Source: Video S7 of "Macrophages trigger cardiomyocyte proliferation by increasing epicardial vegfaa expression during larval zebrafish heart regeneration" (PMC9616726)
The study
The authors use a laser to injure the apex of the heart ventricle in living, anaesthetised zebrafish larvae at 72 h post-fertilization, and examine how the heart responds and what macrophages do in it.

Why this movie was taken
It is part of the basic description of the laser lesion, made to follow individual heart muscle cells (cardiomyocytes) near the wound. The larva is Tg(myl7:h2b-GFP;myl7:mKateCAAX): cardiomyocyte chromatin (nuclei) is green and cardiomyocyte plasma membrane (sarcolemma) is magenta. Other cell types are not labelled. No drug treatment is mentioned. One panel, filmed by light-sheet microscopy synchronized to the heartbeat, so that each image is taken at a set phase of the beat, usually mid-diastole. Whether the frames are single planes or projections is not stated. Labels in the early frames mark the laser lesion (circle) and "pioneer cardiomyocytes" (arrows). The printed clock runs from 2.5 to 11.4 hours post injury (hpi); the methods give 3-5 min between scans. Scale bar 50 µm.

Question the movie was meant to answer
What do individual cardiomyocytes bordering a laser lesion do in the hours after injury, and does the lesion change?

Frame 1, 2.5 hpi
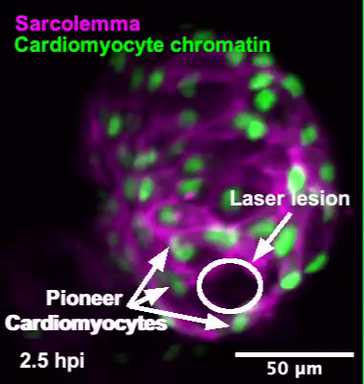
This is the ventricle of a 3-day-old zebrafish larva, a pump whose wall is only about 6 µm thick at this age (PMC7819464), one or two cardiomyocytes deep, with muscular ridges (trabeculae) beginning to project into the lumen. The cardiomyocytes are joined by adhesive and electrical junctions, so they contract as a sheet and must hold together under pressure at every beat. Endocardium lines this muscle, and epicardium normally covers all of its outer face by 76 h post-fertilization (PMC11234374). These layers, and any macrophages, are unlabelled here. Because imaging is gated to the heartbeat, slow cell movements can be separated from contraction.

At 2.5 hpi the wall has a local gap near the apex. The circled area, roughly 25 µm across or a few cells wide, lacks both cardiomyocyte nuclei and sarcolemma, as expected if the laser killed the muscle cells there. Bleaching could contribute to the darkness, and unlabelled cells or debris may occupy the space. Around it the myocardium still looks continuous: sarcolemma outlines a rim, including a thin strip on the outer apical side. Three border cells are marked as pioneers, two on one flank and one on the apical rim. On the opposite, outer flank one border nucleus is very bright. It has not broken up, but in a companion recording whose nuclei match this heart (Video S3) the authors already mark it as apoptosing at 1.0 hpi, so not every cell left at the edge is a healthy survivor.

The test is whether the survivors stay put, divide, stretch or move into the gap.

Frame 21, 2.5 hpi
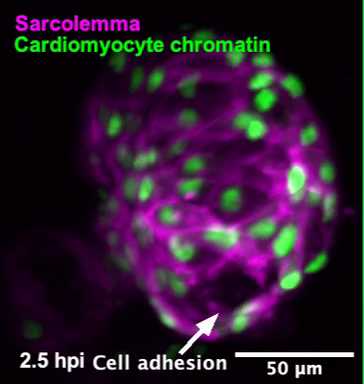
This is still the heart at 2.5 hpi: the opening holds one scan on display, so it cannot show whether border cells stay still, migrate or divide. What it adds is a clear view of the wound edge.

The gap is not cleanly empty. Sarcolemma on its inner side is ragged, and faint patches of it lie between the flank pioneers and the apical pioneer, where the authors mark "cell adhesion". They appear to be indicating contact between cardiomyocytes from opposite sides of the lesion. Such patches could be thin processes from survivors, remnants of killed cells, or membrane at another depth, and one time point cannot separate these.

In heart muscle generally, N-cadherin junctions anchor neighbouring cells' contractile fibres to each other. A link here could therefore carry tension around or across the weakened wall, but no junction protein is labelled. If it is a living bridge, it should persist, thicken or shorten later.

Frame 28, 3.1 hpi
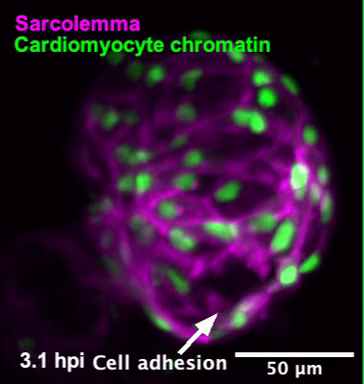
The sarcolemma link across the lesion holds while the wound stays open, and the nuclei bordering it have not yet clearly changed shape. The faint membrane between the flank pioneers and the apical pioneer persists for about half an hour and now reads as thin oblique strands. That makes living processes more likely than loose debris, though membrane at another depth is still possible. The nucleus of the flank pioneer nearer the apex is an oblique oval pointing toward the strands, about one and a half times as long as wide at both the start and the end of this interval. If the strands are pulling on its cell, the nucleus does not yet show it.

The neighbouring dark gap and its ragged inner edge remain much as before, about 25 by 16 µm, and no border nucleus has entered it or divided. Many nuclei elsewhere shift together by a few micrometres while the rim on the pioneers' flank moves slightly outward. This suggests a small change in ventricular position or filling rather than migration. So far, survivors appear to be making or keeping contact before any cell body moves in.

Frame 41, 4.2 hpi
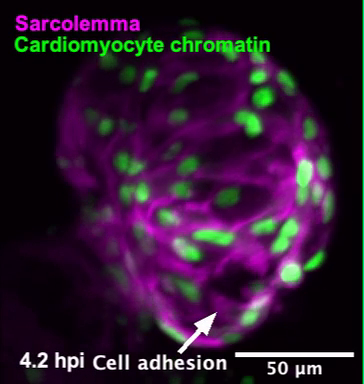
The myocardium is still bridged rather than closed: the wound-edge cells are rearranging slightly while the gap stays open. The sarcolemma between the flank and apical pioneers persists to 4.2 hpi, nearly two hours after it was first seen, which strengthens the case for living contact. Between about 3.1 and 3.5 hpi the nucleus of the flank pioneer nearer the apex lengthens along the line of the strands, from about one and a half to twice as long as wide. Its cell is probably being stretched, although a nucleus turning in depth, or the paler one overlapping it, could look similar.

This pioneer and its apical neighbours also shift together by 4-5 µm toward the opposite flank, where the bright border nucleus barely moves, so the gap looks slightly narrower. Tension through the link could do this, but the ventricle's outline also changes, making a change in filling or orientation a strong alternative.

On the inner border, one nucleus has lengthened along the rim, consistent with its cell being stretched around the weak spot. Nearby, a rod-shaped nucleus resolves into two touching lobes by 3.8 hpi. Without visible chromosome condensation or clear separation, two overlapping nuclei seem likelier than division. A faint nuclear signal appears inside the apical rim only at 4.2 hpi, so it could be an entering cell or a nucleus from another depth.

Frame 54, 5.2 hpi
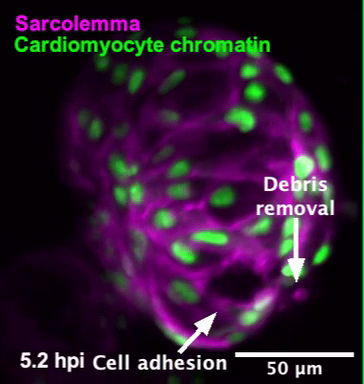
The wound margin appears to be shedding cardiomyocyte remains outward while the gap stays open. Beside the bright border nucleus, hazy sarcolemma emerges on the outer face of the wall from about 4.3 hpi, and by 4.9 hpi it is a compact round body about 5 µm across, still just outside the myocardium at 5.2 hpi. The authors mark this as debris removal. A second small body, faint in both markers, appears outside the bright border nucleus at 4.4 hpi and relocates by up to 8 µm between successive scans before vanishing near 5.2 hpi, while neighbouring nuclei hold still. That fits a phagocyte carrying ingested remains; in this laser model macrophages reach the heart by 2 hpi, mostly from around the pericardium (PMC7604347). Loose fragments stirred by the beating wall could look the same.

The bright border nucleus becomes smaller and less round. The label hides part of it, but in the companion recording of this heart (Video S3) its chromatin sits in two dense clumps from about 4.7 hpi, as expected of a dying cell.

The gap now reads as a darker, cleaner-edged hole about 20 µm across, so the slight narrowing suggested earlier has not continued. The sarcolemma link still spans its apical side. The faint nuclear signal inside the rim at 4.2 hpi is gone by the next scan, so its origin stays open. Clearance thus seems to precede filling.

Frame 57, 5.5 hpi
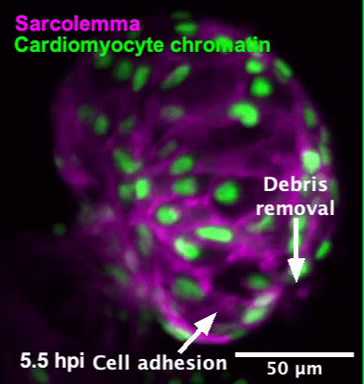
The wound margin is essentially stable from 5.2 to 5.4 hpi. Then, by 5.5 hpi, a cardiomyocyte nucleus about 9 µm long lies within the gap beside the apical rim, close to where a faint nucleus showed for one scan at 4.2 hpi. It appears complete within one scan, with no visible path from the border and no dividing neighbour. At the same step the whole ventricle shifts, the wall toward the atrium comes into view, and nuclei far from the wound change brightness or appear, so a change in imaged depth or heart orientation is likelier than a cell crossing the gap in minutes. The companion recording of this heart (Video S3) supports that: a cardiomyocyte nucleus occupies the same spot, within a few micrometres, from 2.5 to 5.6 hpi. This is therefore most likely a survivor that was already beside the hole but above or below the depth shown here, and the muscle gap is narrower at some depths than it looks.

The sarcolemma link still spans the apical side in this altered view, supporting a durable bridge between survivors. The extruded membrane body remains outside the wall but is fainter. Given the shift, this need not mean digestion or removal, and true closure is not yet shown.

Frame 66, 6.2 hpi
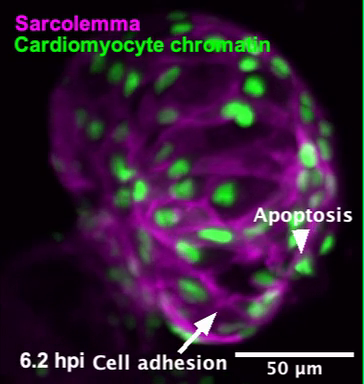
The bright cardiomyocyte on the outer flank of the wound is dying rather than bridging, while its neighbours keep the gap linked. Its nucleus is compact and angular by 5.7 hpi and stays roughly triangular to 6.2 hpi. Its bright area is now about half what it was up to 4.3 hpi, and the authors mark apoptosis here. This is a late stage of a death they date back to 1.0 hpi in the companion recording (Video S3), so the laser probably damaged the cell at the outset. The nucleus has not fragmented here, and no caspase or DNA-damage marker is present.

From 5.6 hpi a faint body roughly 10 µm across, visible only as weak sarcolemma signal, lies against the outer side of this nucleus and keeps its place beside it. Its cell-like size and steady contact suggest a phagocyte holding on to the dying cell, faintly lit by swallowed membrane or its own fluorescence, but a swollen bleb of the dying cell could look similar. The small bright membrane body is still visible at 6.0 hpi and no longer evident at 6.2, consistent with removal or drift out of view.

The nucleus within the gap persists for about 40 minutes without advancing, as expected of a resident cell. The nucleus of the flank pioneer nearer the apex stays elongated toward the bridge, whose crossing sarcolemma strands are sharper, consistent with tension through the contact. The hole beside them remains open.

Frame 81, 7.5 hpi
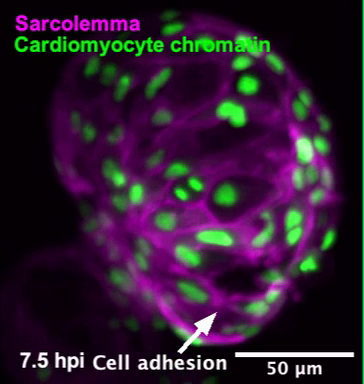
A cardiomyocyte in the intact myocardium, roughly 45 µm from the gap, enters mitosis and separates its chromosomes. Its chromatin is diffuse until 6.8 hpi, compact by 7.1, a dense plate at 7.3 and two masses about 7 µm apart at 7.5, separated at right angles to the plate. That sequence identifies anaphase, but no cleavage is visible yet, so the cell could still become binucleate. Dividing rat cardiomyocytes take apart their sarcomeres (PMC4467976), which may favour division away from the weakened rim. The larval ventricle also gains cells by division at this age, though mitoses are rarely caught (PMC7819464), so one event does not show that injury triggered it.

The dying cell on the outer flank appears to be leaving the muscle layer. Its nucleus loses about a third of its overlapping sarcolemma signal by 6.8 hpi and then lies outside the sarcolemma line that bounds the wall, still bright, angular and unfragmented. The faint body stays pressed against its outer side. Extrusion by neighbours, or pulling by a phagocyte, would both fit; a small depth change could add to the effect. A membrane body outside the wall is evident again at 6.5 hpi, so its earlier disappearance probably was not clearance, unless this is a second fragment.

The gap stays open and the sarcolemma bridge persists. The nucleus within the gap is dimmer and nearer the rim, arguing against steady inward movement.

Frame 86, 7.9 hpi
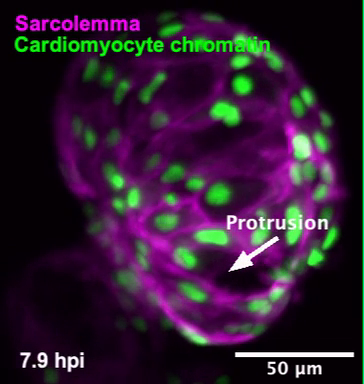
The flank pioneer farther from the apex now appears to hold a thin process at the gap's edge, while the distant mitosis proceeds. The authors mark a protrusion here: faint sarcolemma bounds a dark zone reaching from this cell's nucleus toward the hole. Because the marker labels membrane, that zone could be the cell's own cytoplasm, making the true gap smaller than it looks. In other larvae with this injury, cardiomyocytes beside the wound protrude into it and then bridge it (PMC8601713). The process here does not clearly lengthen over these 20 minutes, so active crawling, probably actin-driven, remains a guess. On the apical side, the bridge changes from forked strands to a more continuous, thicker band by 7.9 hpi, as expected if contact is being reinforced, though a slight depth change could contribute.

The dying cell's nucleus is now displaced along the outer face of the wall: it closes from about 14 to under 11 µm from the spindle-shaped nucleus next to it, still compact and unfragmented. Being carried by a phagocyte or pushed out by the closing wall would both fit.

The dividing cardiomyocyte's chromatin masses move from about 7 to 12 µm apart, and one becomes larger and less dense, fitting telophase. Complete cytokinesis cannot be confirmed. No nucleus advances into the gap; survivors seem to be extending and linking first.

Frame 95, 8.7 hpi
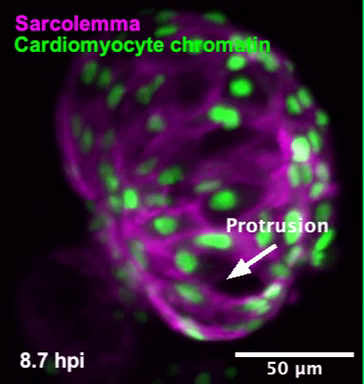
The dying cardiomyocyte now fragments its nucleus, which settles the earlier doubt about its death. Its nucleus slides against the neighbouring spindle-shaped nucleus, about 8 µm away centre to centre, as the chromatin turns lumpy near 8.2-8.3 hpi and lies in several small clumps by 8.4-8.5. In apoptosis generally, caspases cleave the nuclear scaffold and DNA. Here the nucleus stayed compact for about two and a half hours, then broke up within 15-20 minutes.

Clearance begins almost at once. By 8.7 hpi a dim, round body carrying nuclear-marker signal surrounds the outer side of the clumps, where only faint membrane signal lay before. H2B-GFP released into an attached phagocyte would explain it; leakage into a swollen remnant of the cell itself would look similar, and phagocytes are unlabelled.

Far from the gap, the dividing cardiomyocyte's daughter nuclei elongate, dim and move from about 12 to 20 µm apart, as expected when chromatin decondenses and the cells spread. Sarcolemma lies between them, making completed cytokinesis more likely, though unproven.

The gap remains open. The nucleus of the pioneer that holds the protrusion rounds up, arguing against steadily rising stretch, and the protrusion shows no clear advance beyond the ventricle's small shift.

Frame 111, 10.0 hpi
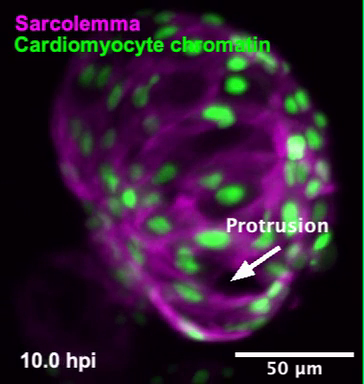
The wound border now loses most of the dead cardiomyocyte's chromatin, while the gap stays open. The bright fragments on the outer flank shrink to separate points by 9.3 hpi, and by 10.0 hpi only a tiny speck remains at the edge of the dim round body, now 10-12 µm across and filled with weak nuclear-marker signal. From scan to scan the specks change place but stay on or inside this body. That fits fragments carried and broken down inside a phagocyte, probably a macrophage, as the authors show for labelled macrophages in another heart (Video S5). With phagocytes unlabelled here, a swollen cell remnant could look similar. The smooth elongated nucleus next to it persists, so it is probably a surviving neighbour, and pale cardiomyocyte nuclei line the wall between it and the gap.

The nucleus of the pioneer with the protrusion changes from round to indented and two-lobed, without condensed chromosomes, so deformation or an overlapping second nucleus is likelier than mitosis. Its protrusion does not clearly advance. The gap's outer flank moves inward about 2 µm, but so does neighbouring wall.

Far from the gap, the presumed daughter nuclei persist about 27 µm apart, with sarcolemma between them, consistent with two surviving daughter cells.

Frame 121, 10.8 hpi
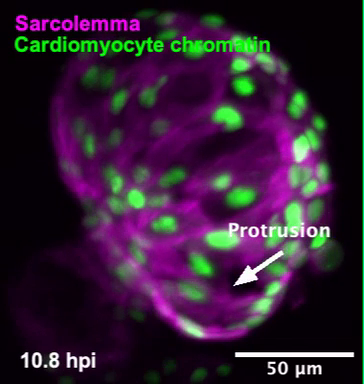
The flank pioneer's nucleus reshapes as the gap becomes slightly narrower, although the hole remains open. By 10.4 hpi its two lobes have merged into a smooth oval that points obliquely toward the lesion, still without condensed chromatin. This favours one deformed nucleus over the overlapping pair suggested earlier, and rules against mitosis. By 10.8 hpi the pioneer is about 4-5 µm closer to the outer flank, but nuclei across the central myocardium shift 3-4 µm the same way while the outer flank moves less. Rotation or altered filling of the ventricle could therefore explain most of the narrowing; only 1-2 µm might be the pioneer's own advance. Its protrusion cannot be shown to lengthen.

On the outer flank, the last bright chromatin specks have gone by 10.8 hpi, leaving an evenly dim round body about 11 µm across outside the wall. This fits digestion inside an unlabelled phagocyte, but a swollen cell remnant remains possible. Clearance is thus further along than closure.

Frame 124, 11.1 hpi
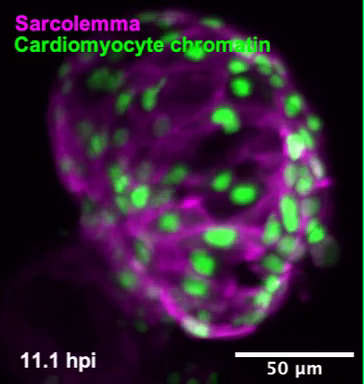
Survivors now seem to be covering the lesion with membrane rather than moving whole cells into it, although a hole remains. A patch of sarcolemma appears on the flank pioneer's side of the gap by 10.9 hpi and is brighter by 11.1, while another brightens along the inner margin toward the outer flank. The fully dark area is now only about 12 µm across, against roughly 20 µm at 5.2 hpi. Spreading cell processes, probably actin-driven, would fit, with new contacts to follow. However, nuclei appear or change brightness far from the wound by 11.1 hpi, so a shift in depth or orientation could contribute, and the removed arrow had hidden part of the hole.

The pioneer's nucleus barely advances and rounds up, as does its apical neighbour's, giving no sign of rising stretch. Neither nucleus shows mitotic condensation. The dim round body outside the wall persists but is fainter, consistent with continuing digestion of the remains, though still unproven.

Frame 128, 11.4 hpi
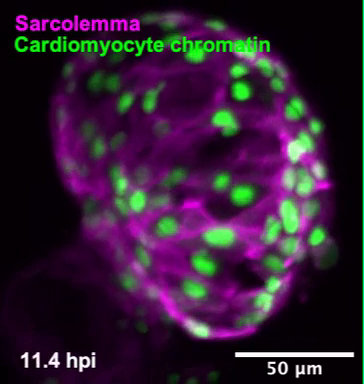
The wound border holds its position to the end of the movie, with survivors bridging the lesion but not sealing it. The sarcolemma patches beside the flank pioneer and along the inner margin persist to 11.4 hpi, so they are not a one-scan change. They do not visibly spread, however, and the dark hole remains about 12 µm across. That fits processes that have reached a temporary limit, or whose advance is too slow to resolve in about 20 minutes, but membrane at a shifted depth is still possible.

The pioneer's nucleus becomes oval and oblique again while barely moving, so its repeated reshaping is a poor gauge of steady tension. Several nuclei briefly look elongated or doubled at 11.2 hpi and recover by the next scan, which indicates heart motion during imaging rather than division. The dim round body outside the wall persists.

Over nine hours, the movie supports border-cell death and durable membrane contact across a partly narrowed lesion, but shows no clear entry of a cardiomyocyte nucleus from the border and no complete closure.

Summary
The larval ventricle is a thin sheet of coupled cardiomyocytes that must keep pumping while wounded. At 2.5 hpi the apical myocardium has a gap about 25 µm across, with faint sarcolemma already linking survivors on its two sides. That link persists and looks thicker and more continuous by 7.9 hpi, as expected if surviving cells reinforce contact across the weak spot.

The wound border also loses a cell. One bordering cardiomyocyte, already marked as apoptosing at 1.0 hpi in the authors' companion recording of this heart (Video S3), has a compact, angular nucleus by 5.7 hpi. It comes to lie outside the wall's sarcolemma, slides along the outer face from about 7.5 hpi and fragments at 8.2-8.5 hpi. A faint body rests against it from 5.6 hpi; a round body there carries nuclear-marker signal by 8.7 hpi and holds no bright chromatin by 10.8 hpi, probably a phagocyte digesting the remains. Membrane debris also appears outside the wall by 4.9 hpi.

Far from the gap, another cardiomyocyte divides its chromosomes at 7.5 hpi. Late on, sarcolemma patches appear at the margin, and the dark hole measures about 12 µm from 11.1 hpi. Part of this narrowing may reflect movement of the heart or a change in imaged depth.

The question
The movie answers this partly. Bordering cardiomyocytes mostly hold their places, keep membrane contact across the lesion (4.2, 7.5 hpi) and change nuclear shape. One appears to extend a process toward the hole (7.9, 10.0 hpi), as reported in other larvae with this injury (PMC8601713), though its lengthening is not demonstrated here. One border cell dies, very probably by apoptosis, and is moved out of the muscle layer (5.7-8.7 hpi). No border cell clearly divides or moves its nucleus into the gap; the nucleus that appears there at 5.5 hpi was most likely a resident survivor at another depth.

The lesion becomes smaller but stays open: its darkest area falls from about 150 to 80 µm² between 7.5 and 11.4 hpi. The movie cannot separate active spreading from rotation, filling or depth changes. Without an uninjured control or a junction marker, it also cannot show that injury caused these behaviours or that the contacts are adhesive.

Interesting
1. The dying border cell takes its time: it is abnormal within about an hour of injury, its nucleus stays compact for some two and a half hours, then breaks up in 15-20 minutes at 8.2-8.5 hpi. The laser may leave a rim of doomed cells that go on occupying the wall for hours. I am confident of the death and its order, less of its cause. A live caspase reporter, with laser dose varied, would test it.

2. The dying nucleus ends up outside the muscle and beside a faint cell-sized body hours before it fragments (5.6-8.2 hpi), and H2B-GFP signal then appears in a round body there. The wall may extrude dying cells outward, or a phagocyte may pull them out. The sequence is clear; that the body is a phagocyte is a guess. Labelled macrophages, and macrophage-depleted larvae, would test it.

3. A cardiomyocyte about 45 µm from the gap enters anaphase at 7.5 hpi, and its presumed daughters separate. Replacement might come from unstrained muscle, or this may be normal growth. Anaphase is certain; a link to injury is not. Mapping divisions against distance in injured and uninjured siblings would test it.

